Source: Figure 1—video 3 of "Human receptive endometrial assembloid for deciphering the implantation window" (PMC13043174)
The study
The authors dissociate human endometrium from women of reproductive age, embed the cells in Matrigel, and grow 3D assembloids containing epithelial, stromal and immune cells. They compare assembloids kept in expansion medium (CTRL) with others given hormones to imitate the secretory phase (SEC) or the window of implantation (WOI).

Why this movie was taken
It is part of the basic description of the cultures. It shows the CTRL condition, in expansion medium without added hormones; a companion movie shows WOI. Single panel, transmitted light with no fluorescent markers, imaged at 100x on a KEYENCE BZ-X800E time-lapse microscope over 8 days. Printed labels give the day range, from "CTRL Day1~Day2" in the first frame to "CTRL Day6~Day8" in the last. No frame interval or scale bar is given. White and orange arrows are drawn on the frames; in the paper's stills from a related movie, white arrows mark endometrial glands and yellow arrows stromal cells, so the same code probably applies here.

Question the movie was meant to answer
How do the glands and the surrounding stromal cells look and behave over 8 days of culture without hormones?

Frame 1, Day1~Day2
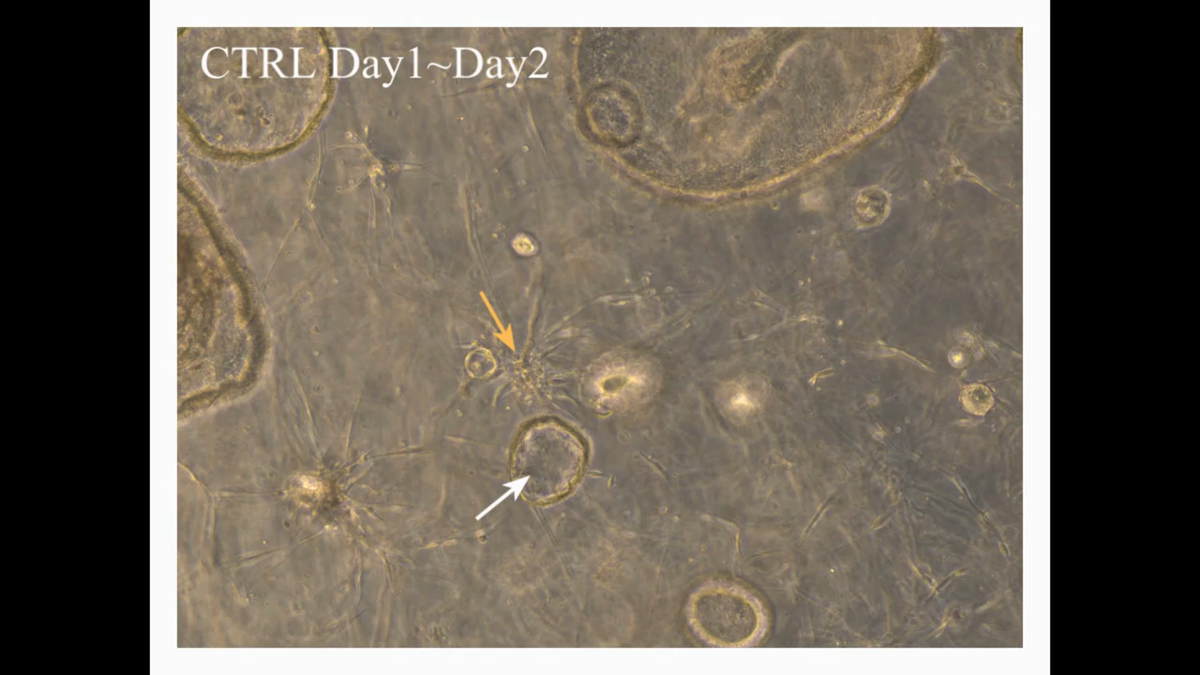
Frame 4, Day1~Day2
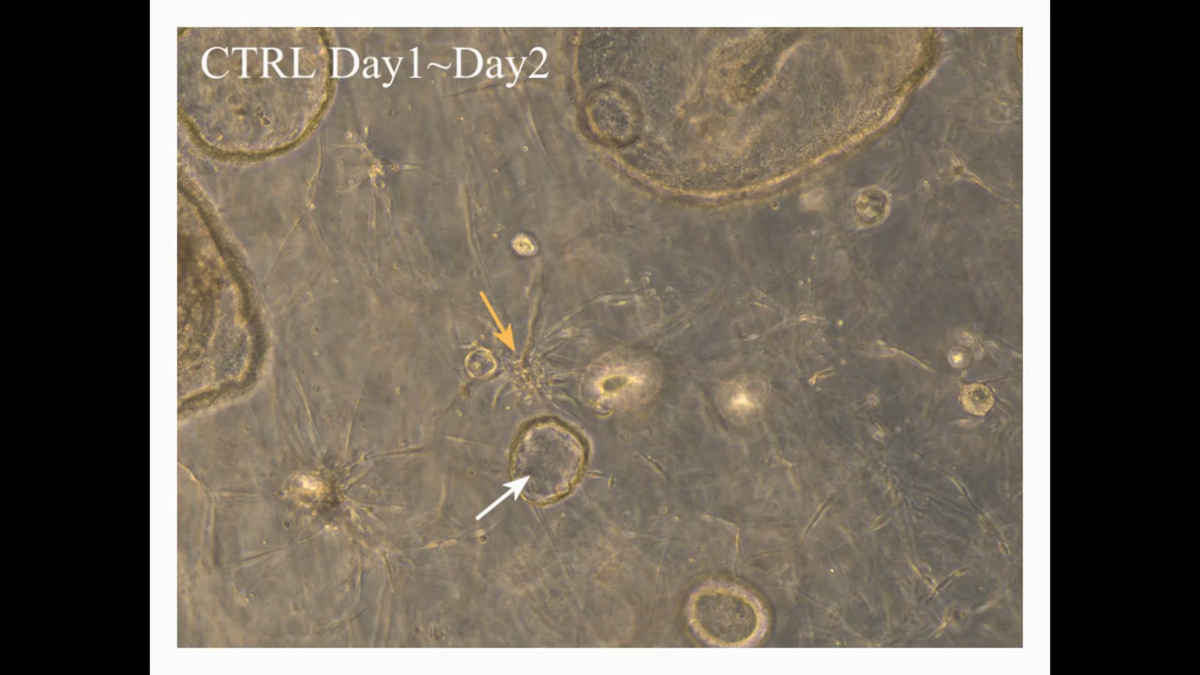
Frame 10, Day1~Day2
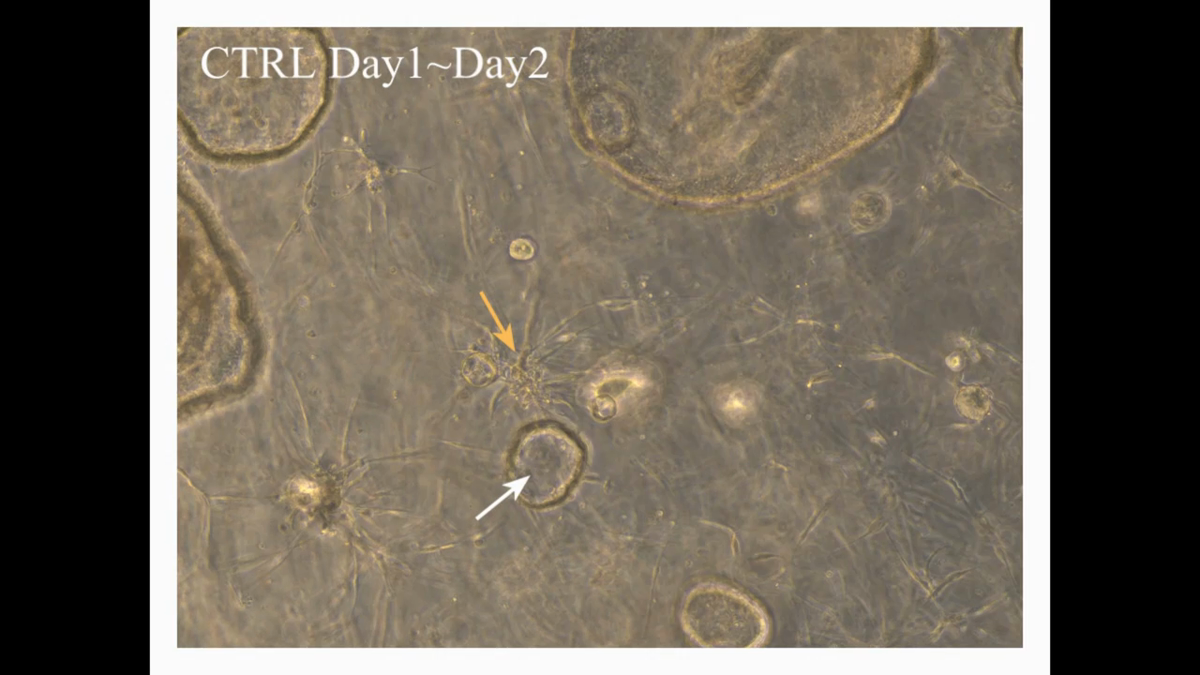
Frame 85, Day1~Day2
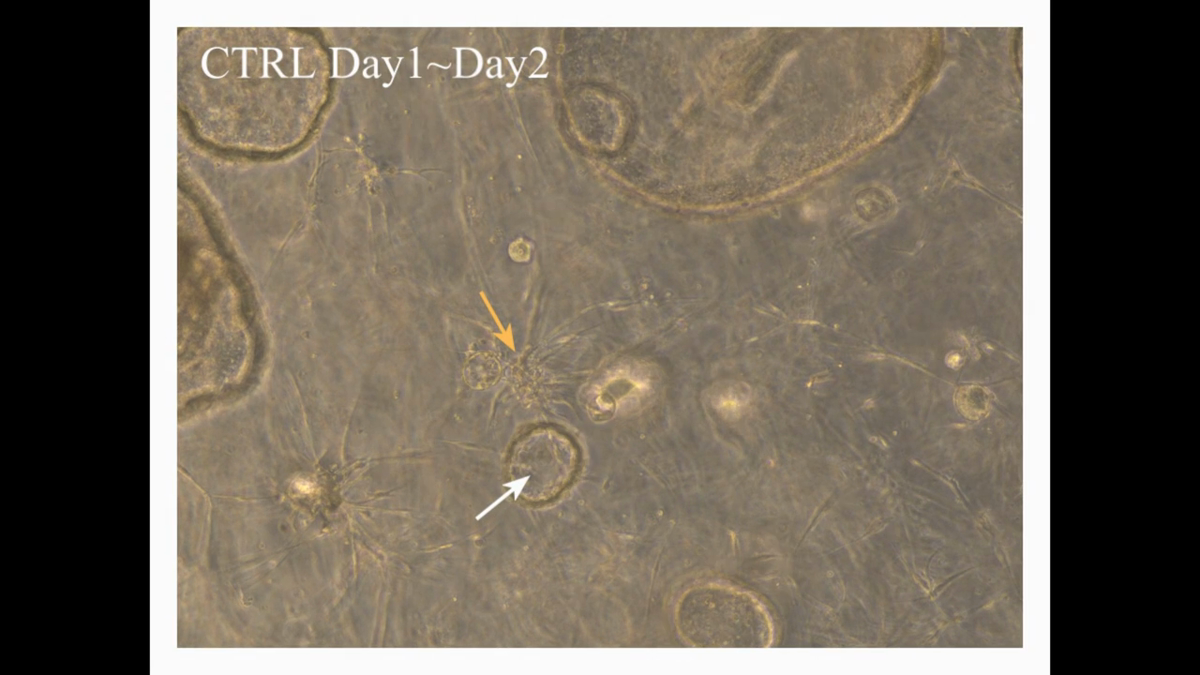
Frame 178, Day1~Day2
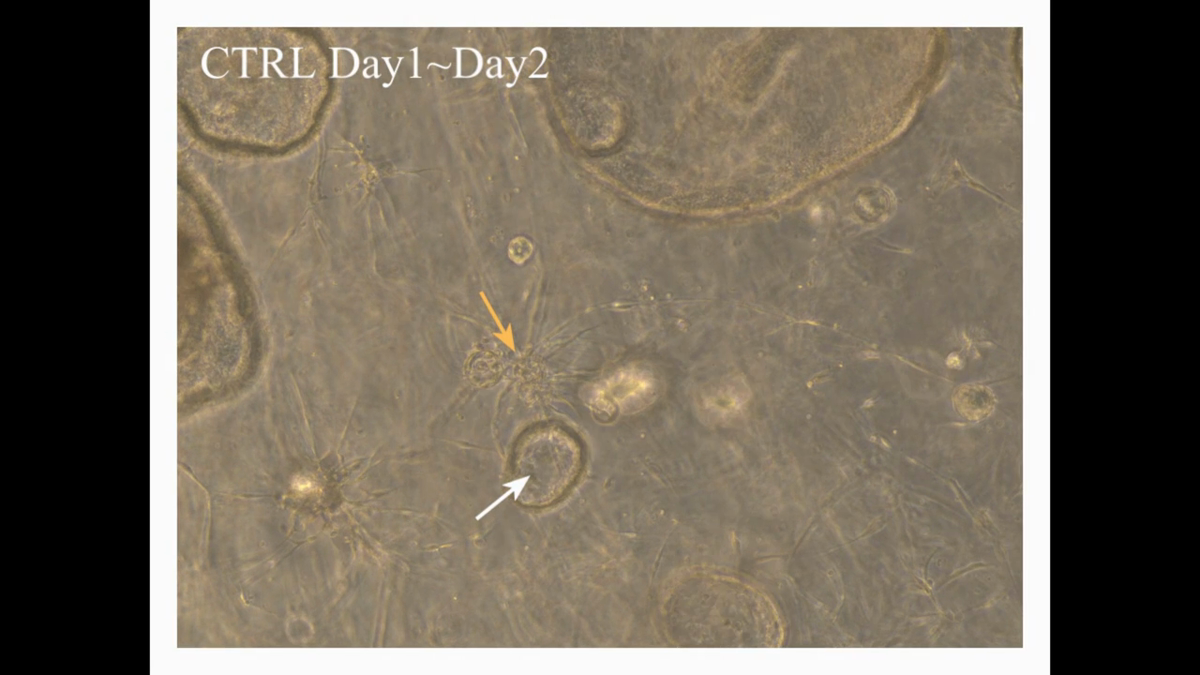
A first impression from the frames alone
A small sphere pressed by the big cyst loses its outline and separates into loose bodies. Seen: during Day1~Day2 a rounded, rimmed granular sphere sits beside the bright body. In the same relative place there is a dark, smooth, round body through most of Day3~Day5, which looks irregular and granular in the last sheets of that block (about frames 726-754). At frame 760 a compact clump of refractile bodies lies there, and by about frames 943-1016 these are several separate small round bodies, later fainter. The bright body beside it stays intact. Inference: the same sphere probably collapsed and fragmented, by cell death, rupture or cell dispersal. Being squeezed or displaced by the growing cyst wall is one possible cause, which would make it a case of one gland harming another. The notes do not cover this fate. Identity across the two recording gaps rests on position only.

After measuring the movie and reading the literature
A small cell ball breaks apart, cause unknown
In one film of human womb-lining tissue grown without added hormones, one of six small bodies followed, a cell ball beside a big growing gland, bulges on one side and separates into loose round bodies; the film does not show why.

What cannot be tested comes first: there is no death marker, lineage marker or z-stack, so the cause of this event, and real contact with the cyst in depth, remain open. The claim covers one event in one movie: 1 of 6 small bodies followed came apart.

A small granular sphere lies outside the lower right wall of the largest cyst and is intact through Day1~Day2. In Day3~Day5 its outline becomes uneven from about frame 586, is notched by 685, and between 694 and 754 a rounded, blebbed mass comes out on the side away from the cyst, leaving a dark remnant. After a recording gap, a clump with bright refractile bodies lies there at frame 760 and separates into about four bodies by 925-991. The observation holds and starts earlier than the first reader stated. Identity across the second gap is inferred from position and form.

During the bulge the sphere's self-correlation falls to 0.58 while the bright neighbour stays near 0.98 and sharpness is steady. Against this, two other moving bodies score as low or lower without breaking up, and larger image changes occur at 706-715. The pictures carry the claim.

Pressing by the cyst is not supported. The wall advanced roughly 45 px while the sphere was intact, about 10 px more by frame 541, then stayed at 109-113 during break-up onset and withdrew in Day6~Day8. Its farthest measured position, at frame 721, does coincide with break-up, which counts for pressing. But 2 of 3 bodies touching or overlapping the cyst stayed whole, including the bright body, which was displaced more. In the WOI movie, the two squeezed rim vesicles that could be followed deformed without breaking; a third was lost from view.

Local disintegration, probably with cell death, is the best reading (about 0.55). Dispersal of living stromal or immune cells is the main rival (about 0.25), since late pieces change shape and immune cells are present. 

The passages and Figure 1 panels read do not describe the event. The nearest opened paper reports disintegration of whole decidualizing endometrial assembloids; only this single filmed case is new. None of 3 other movies showed a repeat in sampled views. A death dye with z-stacks, comparing small bodies near and far from large cysts, would settle it.

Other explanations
1) Pressed to death by the cyst wall (about 0.08). Needs contact in depth (cannot be run, no z-stack), timing, and more than one pressed body. Timing is mainly against it: wall advanced roughly 45 px (read by eye from the kymograph) in Day1~2 with the sphere intact; then 100 to 110 px by frame 541, 109-113 to frame 721, 107 at 751, and from 338 to 314 (retreat) over Day6~8. Counts are against it: 2 of 3 bodies touching or overlapping the cyst stayed whole. Relative to one debris spot, frame 1 to 760, the bright body shifted about (38,55) px and the sphere about (28,2) (hand-read and tracked positions), so the more displaced body survived. In the WOI movie the 2 rim vesicles that could be followed deform but stay coherent; a third, at the lower rim, was lost from clear view. FOR it: they overlap in projection in Day3~5; the farthest measured wall position, 113 at frame 721, coincides with break-up; extrusion is on the side away from the wall. Delayed harm is not excluded.
2) Living stromal or immune cells dispersing (about 0.25). For: sequential separation, late shape changes, fibres crossing the site; immune cells occur in these cultures. Against: two pieces hardly move, none becomes clearly spindle-shaped. Needs markers; cannot be run.
3) A second object at another depth (about 0.08). For: remnant blurred while the lobed mass is sharp at 745-754. Against: continuous bulge at 685-715; no intact sphere visible in Day6~8. Needs a z-stack; cannot be run.
4) Focus or splice artefact (about 0.03): starts inside a block while neighbours are unchanged, but see the image changes at 706-715.

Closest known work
Nearest opened: PMC8523170 (passages): endometrial assembloids gradually disintegrate in decidualizing conditions through senescent decidual cells, prevented by dasatinib. Same: breakdown of endometrial 3D tissue. Differs: whole assembloid, other medium. 
PMC9645660 OrganoID (passages): tracks single organoids and their death responses under gemcitabine. Differs: drug-induced, cancer organoids.
PMC6514079 (passages): chicken intestinal organoids rotate, migrate and fuse on collision. Differs: fusion, not break-up.
PMC10060271 and PMC12503947: abstracts only, not opened.
Left as new: one filmed case of a single small body coming apart beside a growing gland in hormone-free medium. Searches returned no paper on a gland breaking up its neighbour, but they match titles and abstracts only.

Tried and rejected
Dark-area segmentation in Day3~5: merges with the cyst wall; unusable. Template track of the sphere in Day1~2: slipped to the halo; hand readings used instead. Texture extent in Day6~8: contaminated by wall and fibres; unusable. Self-correlation: real but not specific (orange-arrow sphere 0.55, vesicle 0.21). Wall timing: mainly against crushing, except that the farthest position (113 at 721) coincides with break-up. Other small bodies: 5 of 6 stay coherent. Videos 1, 2, 4: no comparable break-up in sampled views.

